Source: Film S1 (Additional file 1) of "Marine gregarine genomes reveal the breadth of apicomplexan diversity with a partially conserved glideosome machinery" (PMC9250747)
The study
The authors collect Porospora cf. gigantea, a single-celled apicomplexan parasite living in the gut of the European lobster Homarus gammarus. They describe its stages by microscopy, sequence DNA from its cysts and search the genomic data for proteins linked to motility.

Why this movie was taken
It is part of the basic description of the living parasite. Trophozoites (the feeding stage: very long, thin single cells) were picked from the lobster's upper intestine with a pipette and kept in untreated sea water for recording. The body has an apical part, the protomerite, and a long main part, the deutomerite. No genetic modification, drug or fluorescent marker is described; this is a single-panel light-microscopy view on a dark background. The paper does not identify the other particles in the field. No scale bar or clock is visible in the frames supplied; magnification, frame interval and playback speed are not given, and many frames are repeats.

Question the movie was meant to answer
Do isolated trophozoites move and, if so, in what manner, along what path and with what body posture?

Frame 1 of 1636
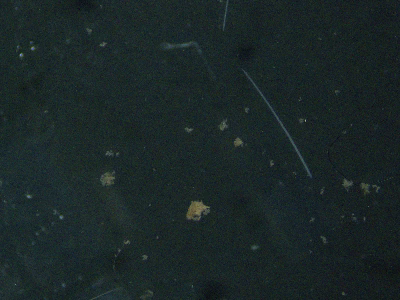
Several Porospora trophozoites lie free in sea water, away from the lobster gut wall where they normally feed. Each is a single, extremely elongated cell, with a short apical protomerite in front of a long deutomerite. The clearest one is a smooth, slender rod in a shallow bow, without kinks, bulges or waves along its length, so the cortex is probably holding the cell fairly stiff. Parts of two similar thin cells enter at the field edges. A sharply bent, blurred body with a swollen end could be another trophozoite out of focus, but its identity is uncertain.

In other apicomplexans, gliding needs no cilia or flagella: myosin anchored beneath the plasma membrane pulls on actin coupled to surface adhesins, driving the cell over a substrate. In many gregarines, a pellicle thrown into lengthwise folds and supported by a cytoskeleton also contributes to stiffness and probably to movement. The movie tests whether these cells still move outside the host, and whether they glide with the body held rigid or advance by bending.

One frame cannot show motion, and the septum between protomerite and deutomerite is not resolved, so the leading end is unknown. The scattered particles give a reference: a cell moving past stationary particles would be propelling itself, whereas shared displacement would suggest flow or stage movement.

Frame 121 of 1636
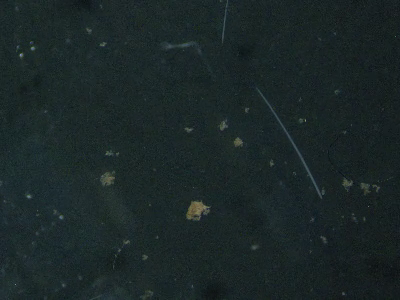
The clear trophozoite is gliding: it advances smoothly along its own long axis by nearly a fifth of its body length while the particles it does not touch stay put, so neither flow nor stage drift explains the shift. It keeps its shallow bow and its length, and its rear passes through positions the body has just occupied, so the whole cell slides along one gently curved track. No bending wave is visible that could push it forward.

Near the end of the interval its tip meets a small particle and shoves it: the particle swings round and shifts slightly aside, while the cell neither slows nor turns. Cell and particle therefore seem to touch, and the leading end can push a loose object out of its way.

The trophozoite above it also advances lengthwise, for a time at under half the clear cell's pace, and the one at the lower edge withdraws almost completely from view on a different heading. Such independent movement suggests that each cell generates its own thrust, probably through surface adhesins drawn rearward by cortical actomyosin, although the movie cannot show the motor. The leading end is probably the protomerite, as gregarines usually glide apical end first.

The bent, blurred body does not travel, leaving its identity unresolved.

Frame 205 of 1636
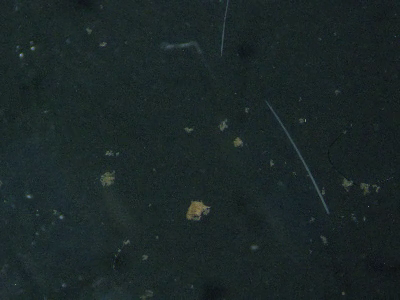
The clear trophozoite keeps gliding without a visible pause, covering about another eighth of its length at much the same pace per frame as before. Both ends advance equally, so the cell is not inching along by stretching and shortening. Each end follows the local direction of the bowed body, and the rear retraces the arc laid down by the front: the held curvature appears to set the path. Such even progress suggests thrust generated continuously along the cortex, probably by many small adhesion-motor units working together, rather than by discrete strokes.

The small particle that the tip nudged now lies along the flank and has come to rest. The sliding surface beside it does not carry it backward, even though it was loose enough to be pushed, so any rearward-moving adhesins there are not gripping it, and the cell drags little water along its side.

The trophozoite above extends farther into view and roughly doubles its earlier slow pace, though it stays somewhat slower than the clear cell. As the clear cell does not speed up with it, the change belongs to that cell's own propulsion or drag. The cell at the lower edge slips out of the field completely. The bent, blurred body still makes no clear headway.

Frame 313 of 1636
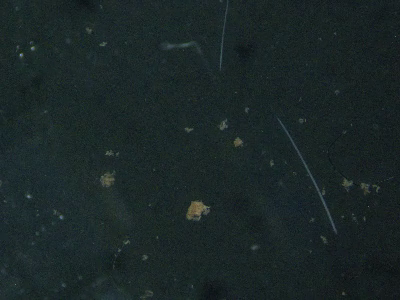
The clear trophozoite sustains its glide, advancing about another sixth of its length at nearly the same pace per frame as before, with no visible stop, reversal or sideways slip. As it advances, the whole cell turns by only a couple of degrees, roughly what its shallow bow predicts for a rigid rod sliding along its own arc. This strengthens the idea that held body shape steers the cell, with the lengthwise pellicle and its cytoskeleton probably keeping thrust aligned with the axis.

Its flank still lies against or almost against the small particle, which does not move rearward with the passing surface, perhaps because the adhesins that bear force contact only the substrate below. The tip also reaches a fainter speck lying directly on its track and goes on past or over it without slowing.

The upper trophozoite slides farther into view, keeping its slight bow, at about two-thirds of the clear cell's pace on average. It loses about a quarter of its speed during the interval while the clear cell holds steady. Thrust therefore seems to be regulated, or resisted, separately in each cell, perhaps through the number of engaged adhesions or local drag. The bent body remains stationary.

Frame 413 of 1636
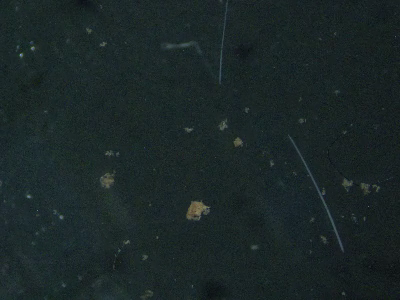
The clear trophozoite is still gliding steadily, advancing just under a sixth of its length with small, similar steps throughout. Since the first frame it has covered nearly two-thirds of a body length with no visible pause. Both ends move by about the same amount, and its heading again turns by only a degree or two.

Its bow also stays on the same side, so there is no sign of the cell rolling about its long axis. *Toxoplasma* tachyzoites, by contrast, often glide helically, rotating as they advance. Here thrust is probably directed along the body axis, perhaps by the pellicle's lengthwise folds, although slight rotation could escape notice in so thin a cell.

The upper trophozoite keeps to about two-thirds of that pace. Its tip passes close to the thin limb of the bent body without visible deflection by either; they may lie at different depths. The bent body still makes no headway.

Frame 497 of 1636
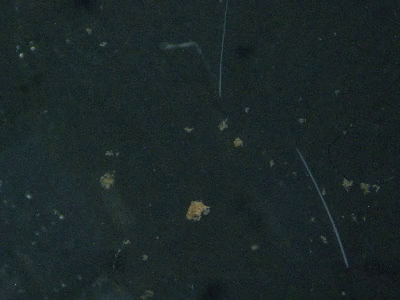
The clear trophozoite is still gliding forward, covering about an eighth of its length in small, even steps, so it has now travelled roughly three-quarters of a body length with no visible pause. Its length holds and its heading turns by less than two degrees in the same sense as before, so curvature is still probably steering it. The bow itself is tightening slightly, by about a tenth, mainly in the front half. In some *Gregarina* species the protomerite appears to control changes of direction (PMC3849649), so the front may be setting a slightly sharper path that the rest of the body follows.

The small particle beside its flank now lies closer to the rear, and over this interval it has neither moved nor bent the cell. Any contact adds too little drag to deflect it, as expected if thrust is spread over many adhesion sites along a stiff body.

The upper trophozoite also advances, and its tip has now cleared the bent body's thin limb. It has speeded up to about four-fifths of the clear cell's pace, while the clear cell has not changed. Each cell's speed probably depends on its own adhesion or drag. The bent body still does not travel.

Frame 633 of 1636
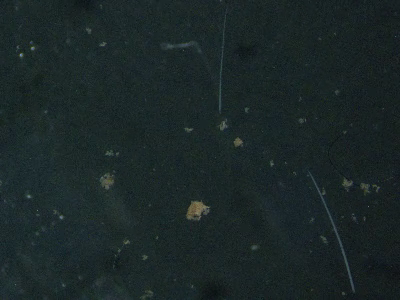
The clear trophozoite keeps up its steady glide, covering another fifth of its length in even steps at an unchanged pace per frame, and has now moved almost one full body length since the start. Nearly the whole cell has therefore passed along the same arc without a visible rest, so its motor probably re-forms adhesions at the front as fast as it releases them at the rear. The heading turns by about three degrees in the same sense. The bow has gone on tightening and is now about 40% more curved than at the start, so the pellicle is stiff but not rigid; the turn per distance travelled has risen with it, as expected if body curvature sets the path.

The trailing ends of both travelling cells look thinner and fainter than their leading ends. In both, a narrow dim band crosses the body about a third of the way behind the leading tip and travels with the cell. It could be the nucleus, free of light-scattering storage granules, or a septum. The matching order in two cells suggests that they lead with the same pole, probably the protomerite.

The upper trophozoite averages about two-thirds of the clear cell's pace, with small rises and dips, and its rear seems to be just entering view. Its tip now nears a particle cluster, with no sign yet of turning. The bent body stays put.

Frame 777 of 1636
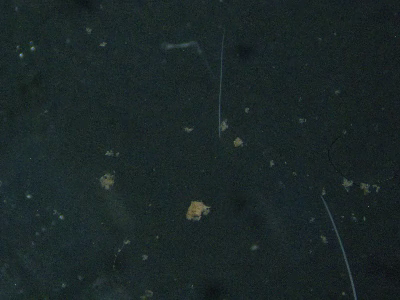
Both trophozoites keep gliding, and neither slows for long on meeting debris. The upper cell's leading tip has slid past the flank of the particle cluster. It passes very close, yet the cell neither turns nor buckles and the cluster shows no clear displacement. The lengthwise pellicle is probably stiff enough to hold the tip on course, though cell and cluster may lie at different depths.

The upper cell's rear is now clearly in view, so the whole cell can be seen: a slender rod about four-fifths as long as the clear one. Its rear advances about as far as its tip, so this cell also slides as a unit. It covers nearly a quarter of its own length, at roughly 85% of the clear cell's pace, again showing that the ratio between them varies.

The clear cell moves another fifth of its length, its front leaving the field. Its rear has just cleared the small flank particle. The tip had nudged that particle on arrival, but it has stayed where it was left while the rest of the body slid by. The cell can therefore push with its front, whereas its flank does not carry this object rearward. The bent body does not travel.

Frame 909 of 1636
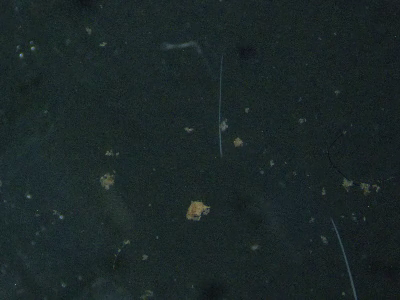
The upper trophozoite glides on past the particle cluster, and its heading is now turning slightly. Its tip has advanced about a fifth of its body length, and the leading third now lies beyond or beside the cluster. The long axis has swung by roughly two degrees as the front curves toward the cluster's side. A collision would more likely push the tip away, so this turn fits a cell following its own shallow bow, as the clear cell did. The bow looks a little stronger than before, so the pellicle is probably stiff but not perfectly rigid. The cluster stays in place as the flank slides by.

The clear cell's visible rear also moves steadily forward, by about a fifth of the cell's length, and the body still leaves the field at the same point. The rear is therefore still retracing the front's track. The upper cell runs at just under 80% of its pace. The bent body stays put.

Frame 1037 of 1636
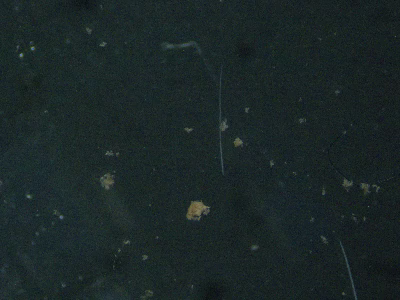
Both trophozoites are still gliding, and the upper cell is now following its own curve past the particle cluster. Its tip advances about a sixth of its length in broadly even steps, putting about half the body beyond or beside the cluster. The flank keeps to the same line there while the front continues to veer the same way, with the axis swinging another degree or two. Because the turn continues after the tip has passed, held curvature remains a better explanation than deflection. The faint rear advances about as far as the tip, and the dim band across the body stays the same distance behind the tip, so the cell is neither stretching nor contracting.

The clear cell's rear advances almost a fifth of its length along the same arc, so the upper cell is back to roughly three-quarters of its pace. As that rear moves off, the speck that lay on the track is left within about 2% of a body length of where it began. A whole cell has thus passed an object in its path without carrying it away.

The bent body still does not travel, and its thin limb lies unchanged near the upper cell's rear. This long, slender form is compatible with a trophozoite, perhaps one that is damaged or poorly attached, but its identity is still unproven.

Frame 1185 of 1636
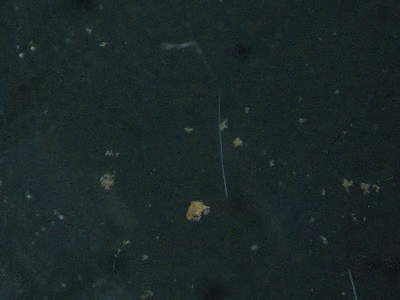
The upper trophozoite keeps gliding as one stiff unit, and nearly three-quarters of its body now lies beyond or beside the particle cluster. Its tip advances just over a fifth of its length in broadly even steps, and its rear moves at least as far. The rear slides down the line its midbody occupied, while the axis swings about three degrees in the same sense, so held curvature still seems to steer the cell well after the tip cleared the cluster.

The bent body's thin limb stays put as the upper cell's rear draws away from it, so any overlap did not tow or detain either one. Its identity is still unproven.

The clear trophozoite's rear follows its old track toward the same exit point, with the upper cell at about 80% of its pace. Both cells thus sustain thrust without a visible pause, probably through continual turnover of surface adhesions.

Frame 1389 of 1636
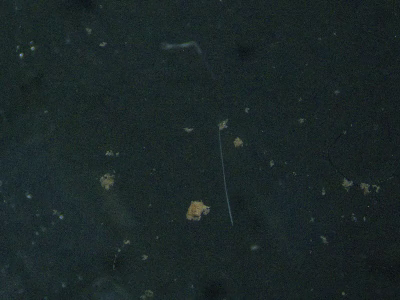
The upper trophozoite has now threaded almost its whole body past the particle cluster, its rear drawing level with it without dragging it along. Its glide is not even: partway through, it slows to roughly half the clear cell's pace for some 60 frames, then recovers, all without stopping. The clear cell's rear, still in view then, does not slow, so this is a change in the upper cell's own thrust or drag and not in the timing of the movie. Other gregarines also glide with discernible changes in speed, often with full stops (PMC3849649), which this cell does not make.

The tip advances just over a quarter of the cell's length and the rear at least as far, and the dim band keeps its distance from the tip, so tip and body slow and recover together. The axis swings another three degrees or so in the same sense, and by now only the tail lies near the cluster, which further favours body shape over contact as what steers it.

The clear trophozoite's rear leaves the field where its front did, so its whole length followed one track at an almost constant pace. Neither cell visibly stopped while in view, despite being outside the host. Internal reserves probably fuel this; gregarines store the carbohydrate amylopectin, abundant in the cytoplasm of another marine species (PMC5452951). The bent body still does not travel.

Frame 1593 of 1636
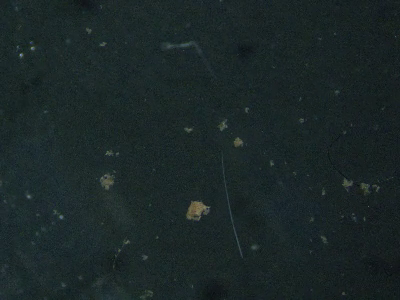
The upper trophozoite has carried its whole body clear of the particle cluster and is still gliding, with no sign of tiring. Its tip advances about 30% of the cell's length in broadly even steps, about a fifth farther than over the previous equal number of frames, which included a slow spell. The axis swings another three degrees or so in the same sense, close to what the body's bow predicts for an arc sliding along itself, even with no part now beside the cluster. That makes contact there an unlikely cause of the continuing turn; pellicle curvature remains the better explanation.

The faint tail is easier to see away from the cluster, and the dim band across the body still lies at the same distance behind the tip, so the cell has kept its length. The rear lies where the midbody had been, and the cluster stays in place.

No propulsive bending is visible, so thrust probably comes from cortical motors and adhesions turning over along the surface. In other eugregarines, actin drugs alter or stop gliding and actin and myosin sit in the pellicle folds (PMC3849649), which makes such a motor plausible here. The bent body stays put.

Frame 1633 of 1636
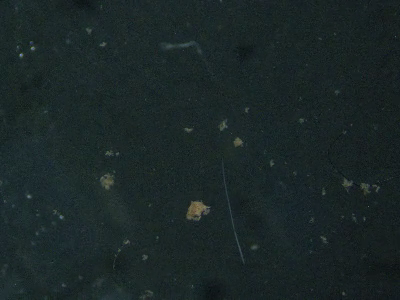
The upper trophozoite is still gliding as the movie closes. Its tip advances about 6% of the cell's length in small steps, which matches its recent pace per frame for this shorter interval. The faint rear follows by a similar amount along the body's own line, and the shallow bow is held. Any turn is too small to measure. The tip passes a blurred particle at a short distance without shifting it, so the cell still stirs up little visible flow.

Across the movie, the isolated trophozoites clearly move: each slides forward along a gently curved track with its body nearly rigid, its bow tightening only slowly, and no bending wave, pause or reversal is visible. This fits substrate-dependent gliding driven by cortical actomyosin and surface adhesins. The movie cannot identify the motor, though, and without a time or length scale it gives no absolute speed; earlier work on *Porospora gigantea* reported gliding at up to 60 μm/s (PMC3849649).

The bent body never travels, so it cannot be counted as a motile trophozoite.

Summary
*Porospora* trophozoites are single, very long cells that propel themselves without visible strokes. In other apicomplexans, myosin beneath the plasma membrane pulls actin coupled to surface adhesins. Actin also takes part in the gliding of other eugregarines (PMC3849649), so a similar motor probably works here, with the pellicle keeping the body stiff, but the movie shows neither.

No clock is available, so times are frame numbers. From the start the clear trophozoite slid lengthwise at a nearly constant pace per frame, covering more than one body length by frame 777; its front left the field near 660 and its rear near 1350. A cell at the lower edge withdrew by about 190. The upper trophozoite, entering at frame 1, was wholly visible by 777. It passed a particle cluster and was still gliding at 1633, its tip having advanced about two of its own body lengths at a pace that repeatedly rose and fell. In both cells front and rear moved together, a dim band across the body kept its distance from the tip, and the rear followed the body's arc. Untouched particles stayed put, excluding drift; one was nudged aside by the clear cell's tip (85–124). A bent, blurred body of uncertain identity never travelled.

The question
The isolated trophozoites do move. They glide forward along smooth, gently curved paths, with the body held as a nearly rigid, shallow bow that tightens slowly. The movie answers clearly on manner, path and posture for two cells. Frames 1, 313 and 777 show the clear cell sliding along its arc; 777, 1185 and 1633 show the whole upper cell doing the same beside stationary particles. No propulsive bending, pause or reversal was visible. The evidence is partial on other points: absolute speed, substrate contact, rotation about the long axis and the motor cannot be determined. The leading end is probably the protomerite. The dim band, about a third of the way behind the leading tip in both cells, could be the nucleus or a septum, and shows that both lead with what is probably the same pole.

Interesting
1. The two cells turn in opposite senses. Relative to its heading, the clear cell veers right (1–777) and the upper cell left (777–1633), as viewed. The clear cell's bow became about 40% more curved between the start and 633, and it turned more sharply per distance as it did so. Turning may follow each cell's bow rather than a fixed handedness. I am confident of the turns, less of the cause. Track many cells and compare bow with turning direction.

2. The clear cell holds its pace, while the shorter upper cell is slower and its pace swings about twofold, from under half to about 90% of the clear cell's, with slow spells near 45–105 and 1215–1275. Over the whole movie it speeds up by only about 15%. The clear cell stays steady in the same frames, so the swings are real. Thrust may depend on length, adhesion or drag; the explanation is speculative with two cells. Measure speed against length on substrates of different adhesiveness, with calibrated time.

3. The clear cell's tip pushed a small particle aside, yet its flank then slid past for a whole body length without carrying that particle rearward. The particle was loose enough to move, so force transfer may be confined to the substrate-facing surface, although the particle may have stuck again. Confidence in the interpretation is low. Add free beads and image in three dimensions, with and without actin inhibitors.

